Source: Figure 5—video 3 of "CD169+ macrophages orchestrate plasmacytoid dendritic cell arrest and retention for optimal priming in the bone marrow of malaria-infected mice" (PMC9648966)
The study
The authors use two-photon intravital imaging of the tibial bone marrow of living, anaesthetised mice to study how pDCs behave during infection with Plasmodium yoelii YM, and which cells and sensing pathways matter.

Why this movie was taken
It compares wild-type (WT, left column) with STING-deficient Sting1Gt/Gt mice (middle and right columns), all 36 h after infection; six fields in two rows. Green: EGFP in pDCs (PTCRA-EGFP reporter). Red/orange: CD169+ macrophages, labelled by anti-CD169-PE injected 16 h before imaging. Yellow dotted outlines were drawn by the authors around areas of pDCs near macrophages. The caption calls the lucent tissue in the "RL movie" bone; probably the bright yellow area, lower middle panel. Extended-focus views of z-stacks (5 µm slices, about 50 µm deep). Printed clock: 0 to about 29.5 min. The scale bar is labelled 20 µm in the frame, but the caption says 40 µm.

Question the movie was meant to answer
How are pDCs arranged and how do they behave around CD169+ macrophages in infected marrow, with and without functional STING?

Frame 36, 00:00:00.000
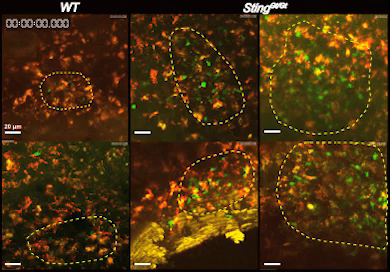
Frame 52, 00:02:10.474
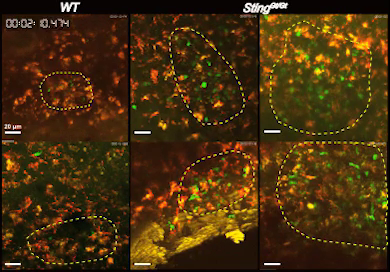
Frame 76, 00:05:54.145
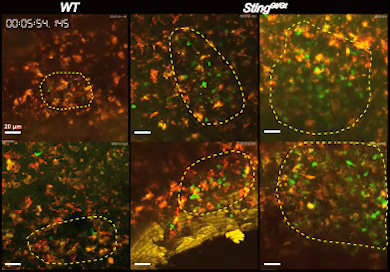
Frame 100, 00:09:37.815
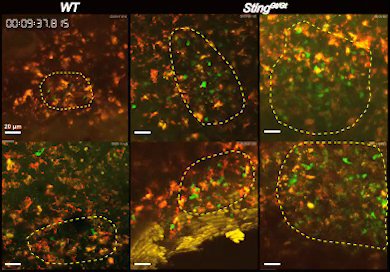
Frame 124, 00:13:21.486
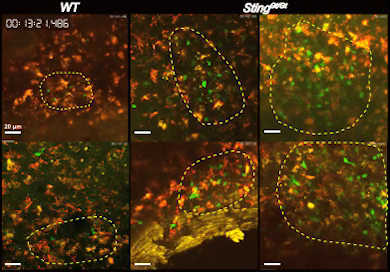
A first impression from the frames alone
A multi-lobed pDC cluster condenses and dims while a double-signal body stands out against it. Seen: the cluster starts as several EGFP lobes around macrophage signal and becomes a compact mass by about frames 74-96. From roughly frame 140 it is a shrinking pDC body pressed against a body carrying both signals, and the EGFP part is smaller and dimmer at the end. The notes describe only outline change in place. Inference: the macrophage may be nibbling or engulfing the pDC, the pDC may be tightly wrapping it, or the lobes may be leaving in depth. Material transfer between these partners would be a new kind of interaction here.

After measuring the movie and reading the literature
Fading green cell beside a yellowing macrophage
A clump of green immune cells tightens beside a macrophage that becomes temporarily yellower and then both lose green, which is most likely cells overlapping and shifting in a flattened 3D view, although the movie cannot rule out a little uptake.

The test that would settle this finding cannot be run here. The movie is a flattened view of 5 µm slices, and no slices are available, so overlap in depth and uptake by the macrophage cannot be told apart directly. The result concerns one cluster.

In malaria-infected marrow, plasmacytoid dendritic cells stop beside CD169+ macrophages, and without STING they form larger clusters. In this cluster, several green lobes draw together round a red and yellow body over about seven minutes. The green total first rises, so this phase is gathering. Later the lower green body falls to 0.56 of its start, mostly between about 25 and 28 minutes. It fades with its outline kept and then partly recovers.

The reader predicted that a macrophage taking material should gain green. My first measurement found no gain, but it mixed in neighbouring green lobes. With those masked, the red body does gain: its green to red ratio rises from 0.56 to 0.72 by about 20-23 minutes, with steady red, and then falls to 0.64. The observation that a double-signal body stands out is therefore right.

Two features favour overlap over uptake. The overlap signal grows as a green-only area beside it shrinks, and total green in the upper region never exceeds its start. Second, during the steepest loss from the pDC the red body also loses green. Neither is proof: a neighbour that takes up EGFP would also leave the total unchanged, and quenching could remove it later.

How unusual is the rise? Across the main movie and four others, similar rises occurred in 15 of 422 red bodies: 8 of 120 beside green and 7 of 302 with none nearby. It is uncommon, somewhat commoner beside green, and does not need a pDC. Overlap and uptake both predict that excess. Dimming at fixed green sites was seen in 3 of 3 other movies measured, with cells walking away included. A modest field-wide loss of pure green may add to the fading.

Macrophages have yellow signal of their own: the authors' response image labels such bodies red autofluorescence. That explains the starting colour, not the change.

The text passages read and the figures opened (2, 3, 4, 5, Figure 5 supplement 1) report arrest, contact and clusters but follow no single contact. The nearest related transfer, CD169+ blebs on lymphocytes, runs the other way and is attributed to tissue preparation. Rearranging cells seen in projection is the best reading, at 0.70; uptake stays possible but unsupported.

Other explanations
1. Nibbling or engulfment by the macrophage. For: green rises in the red body to frames 166-186 while an upper lobe disappears; later fall could be quenching in acidic compartments. Against: reversible gain, no fragment or cup resolved, the main pDC loss (4447 to 2997) comes with loss in the partner. 0.12.
2. Tight wrapping by the pDC. For: green above and below the red body early; paper measures long contacts. Against: one green body sits below rather than around it later; resolution too low. 0.08. It could coexist with overlap.
3. Field-wide loss of EGFP display or bleaching as the main cause. For: rest of pure green 0.88 in sum, 0.71 in area. Against: target falls further, to 0.56; some pDC sites held or rose, ratios 0.86, 1.35, 1.74, while others fell, 0.58 and 0.0. 0.05.
4. pDC death or leakage. For: uniform fading. Against: partial recovery, no blebs resolved. 0.05.

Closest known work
Nearest, opened: PMC9648966 (source). Same: pDCs arrested and clustered against CD169+ macrophages in this infection and genotype. Left over: the time course of one contact, with a passing rise in green over the macrophage; not established as transfer.
PMC3365896 (opened): CD169+ macrophage blebs acquired by lymphocytes and some CD11c-high cells. Opposite direction, lymph node; real-time imaging saw no acquisition and authors favour tissue preparation.
PMC10227409 (opened): contact-dependent macrophage activation of pDCs in vitro, CD11a, TLR7 and STING; material transfer proposed towards pDCs.
PMC11254756 (opened): pDCs followed in living marrow; passages read concern megakaryocytes, not macrophage uptake.
PMC9619110 and PMC5085251: abstracts seen in searches only; autofluorescence of phagocytic skin macrophages, and STING-licensed macrophages priming pDCs in this malaria model.

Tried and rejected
Withdrawn from my first draft: 'the yellow body gains no green' (upper box included pure-green lobes); 'rest of field stable, so no bleaching' (that measure included bone); 'no yellow neighbour showed a gain' (of 12 anchored green sites at 0.75 or less with a yellow neighbour, 3 neighbours rose to at least 1.14, none with rho below -0.15).
Also rejected: a fixed lower box that exaggerated the loss as the body moved up (replaced); the yellow-pixel census, which depends on each movie's display (naive WT 0.149, infected WT 0.139, naive STING only 0.002). Yellow bone shows broad signal in both channels but says nothing certain about cells. Yellow bodies in the DT-treated field were seen by eye, not counted against an untreated baseline. First script failed on an import.

